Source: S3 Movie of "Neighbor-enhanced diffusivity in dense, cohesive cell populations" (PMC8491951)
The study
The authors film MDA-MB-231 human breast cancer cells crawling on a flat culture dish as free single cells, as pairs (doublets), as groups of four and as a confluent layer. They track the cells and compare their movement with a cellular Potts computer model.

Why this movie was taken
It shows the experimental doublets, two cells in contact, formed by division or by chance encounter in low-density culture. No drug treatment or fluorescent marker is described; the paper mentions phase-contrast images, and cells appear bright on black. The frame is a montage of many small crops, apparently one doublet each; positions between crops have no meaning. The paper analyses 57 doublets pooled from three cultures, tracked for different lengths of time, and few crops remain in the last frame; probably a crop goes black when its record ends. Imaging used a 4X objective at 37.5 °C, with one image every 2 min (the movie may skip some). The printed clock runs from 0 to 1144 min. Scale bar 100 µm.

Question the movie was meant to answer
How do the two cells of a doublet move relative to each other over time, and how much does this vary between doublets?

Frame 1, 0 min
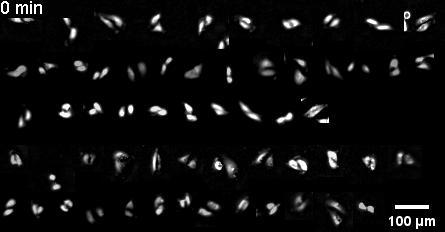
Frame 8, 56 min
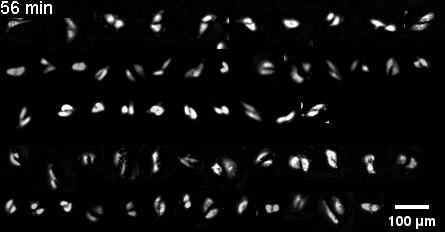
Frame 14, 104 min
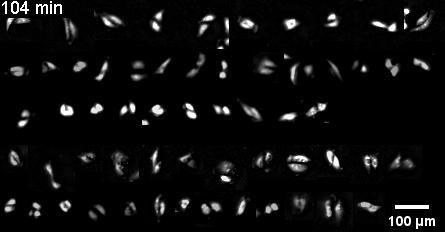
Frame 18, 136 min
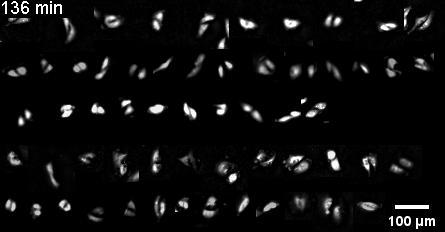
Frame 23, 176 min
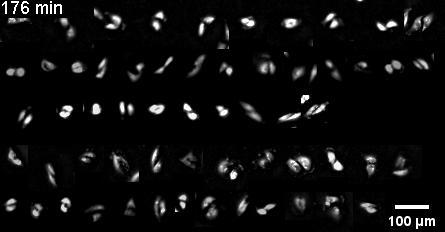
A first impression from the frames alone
A spindle pair alternates between overlap and end-to-end with a near-regular period of roughly 95-100 min. In the sampled frames the two cells overlap at about 0-56, 160-176, 256-264 and 352-368 min, and lie end to end or strongly offset at about 96-104, 192-224 and 288-304 min. The notes treat these slides as separate events; in order they look like about three cycles of one oscillation on an almost fixed axis. Inference: each cell may reverse polarity when only its tip still touches, giving a relaxation oscillator, or may pass its partner and then turn back. Three cycles in one pair can arise by chance.

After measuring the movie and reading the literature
Spindle cell pair mostly rotates by trading places
A pair of long breast-cancer cells that seems to slide back and forth mostly turns in one direction, the cells passing each other and trading ends, with one turn-back and no proven clock, and the source paper already describes such rotation with occasional reversals.

First, what came out against the claim. The period is not established. The target pair gives two clear intervals between overlaps, 88 and 104 min, after a first cycle of about 160 min; intervals between maxima are 64 and 112 min. Correlated noise gives an equally high autocorrelation peak in 29% of runs, and only 10 of 59 crops exceed such noise at p<0.05. The movie has 8 min steps, so the proposed 2 min test cannot be run.

What is seen is real alternation between side by side and end to end. Centre separation falls to 15-18 µm at 168, 256 and 360 min and rises to 36-38 µm in between, smoothly enough to exclude splices.

Do the cells pass or turn back? Two tests are needed. At overlap, the flank on which each end cell lies flips if the cells pass. It flips at 3 of 3 overlaps, in all six analysis settings, and the cleft can be seen tilting through the axis. But a cell shuttling along one side of its partner would also pass. So I asked whether the flank also flips while the pair is end to end. In the two stretches bounded by overlaps it does, as in rotation; in the opening stretch it does not, which is a turn-back at tip contact. The pair therefore rotated on in 2 of 3 end-to-end phases and reversed in 1. The reader's reversal idea is right for one event and wrong as the general rule.

In 14 elongated crops the same automated tests give 36 passes, 13 bounces and 21 ambiguous overlaps, and 32 rotating, 8 shuttling and 16 ambiguous stretches. Rotation is the majority where a call could be made, but many events could not be called, and the neighbouring spindle pair is clear at only 1 of 3 overlaps. Simulation matches in one example each: the adhesive doublet turns about 1,890°, the non-adhesive one separates.

The paper already contains this. It describes near-universal doublet rotation as position swapping, slowest when stretched, with reverse-turns; Fig 2 plots the stretch period (153±64 min) and S3 Fig the number of reverse-turns, none in roughly 0.3 of 57 doublets. Fig 8 offers a mechanism. The nearest other paper opened, PMC10259515, reports hair-cell pairs inverting by up to a half-turn.

Cause and polarity are untested. What remains is a small description: long doublets turn in half-turn steps with end-to-end dwells, usually rotating on.

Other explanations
1. Tip-contact reversal each cycle (shuttling relaxation oscillator): against, 2 of 3 end-to-end phases; for, 1 of 3, so it occurs but does not account for the record. About 8% as the general account of this pair. In 14 elongated crops, 8 of 40 classified stretches look like shuttling, so reversal is a real minority behaviour there. 2. Bounce at overlap: 0 of 3 in the target; 13 of 49 classified overlaps in the 14 crops, by an automated test not checked by eye in most crops. 3. Irregular timing without a clock: about 85% likely, p=0.29; compatible with rotation. A clock is not excluded by so short a record. 4. Artefact: under 5%; frame changes are gradual until records end. 5. Axis guided by neighbours or substrate: untested.

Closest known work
PMC8491951 (source, opened): same movie; already has stretch-contraction at half the rotation period, swapping and reverse-turns. PMC10259515 (opened, searched passages): zebrafish hair-cell pairs invert by rotating up to 180°, and it reviews rotating pairs in vitro with sigmoid junctions; differs in tissue and in a single half-turn. PMC5161303 (abstract only): model of cells colliding on stripes that reverse, stick or walk past. PMC7985374 (abstract only): MDA-MB-231 doublets in confinement. PMC9943890 (abstract only): rotation of unconfined T84 colonies. Left as new: only the descriptive split of passes, bounces, rotations and shuttles in elongated crops of this movie.

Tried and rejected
1. My first report took the flank flip at overlap as proof of rotation. That was insufficient: a cell shuttling along one side also flips there. The end-to-end test was added. 2. Neighbouring spindle pair: first described as favouring passing. With medians, only 1 of 3 overlaps is a clear pass (104 min) and 2 are ambiguous; 1 of 2 stretches is rotation, 1 ambiguous. Narrowed. 3. The 14 elongated crops were 12 with axis order of at least 0.91 plus two with lower order (0.86, 0.73) that I added by choice; the latter contribute 10 of the 36 passes and 6 of the 32 rotations. 4. FFT periods over 59 crops are trend-dominated; not used. 5. Autocorrelation at 2 min, nuclear labels, and a persistent-sliding simulation: the first two cannot be done with this movie; AR(1) and gamma nulls replaced the third.

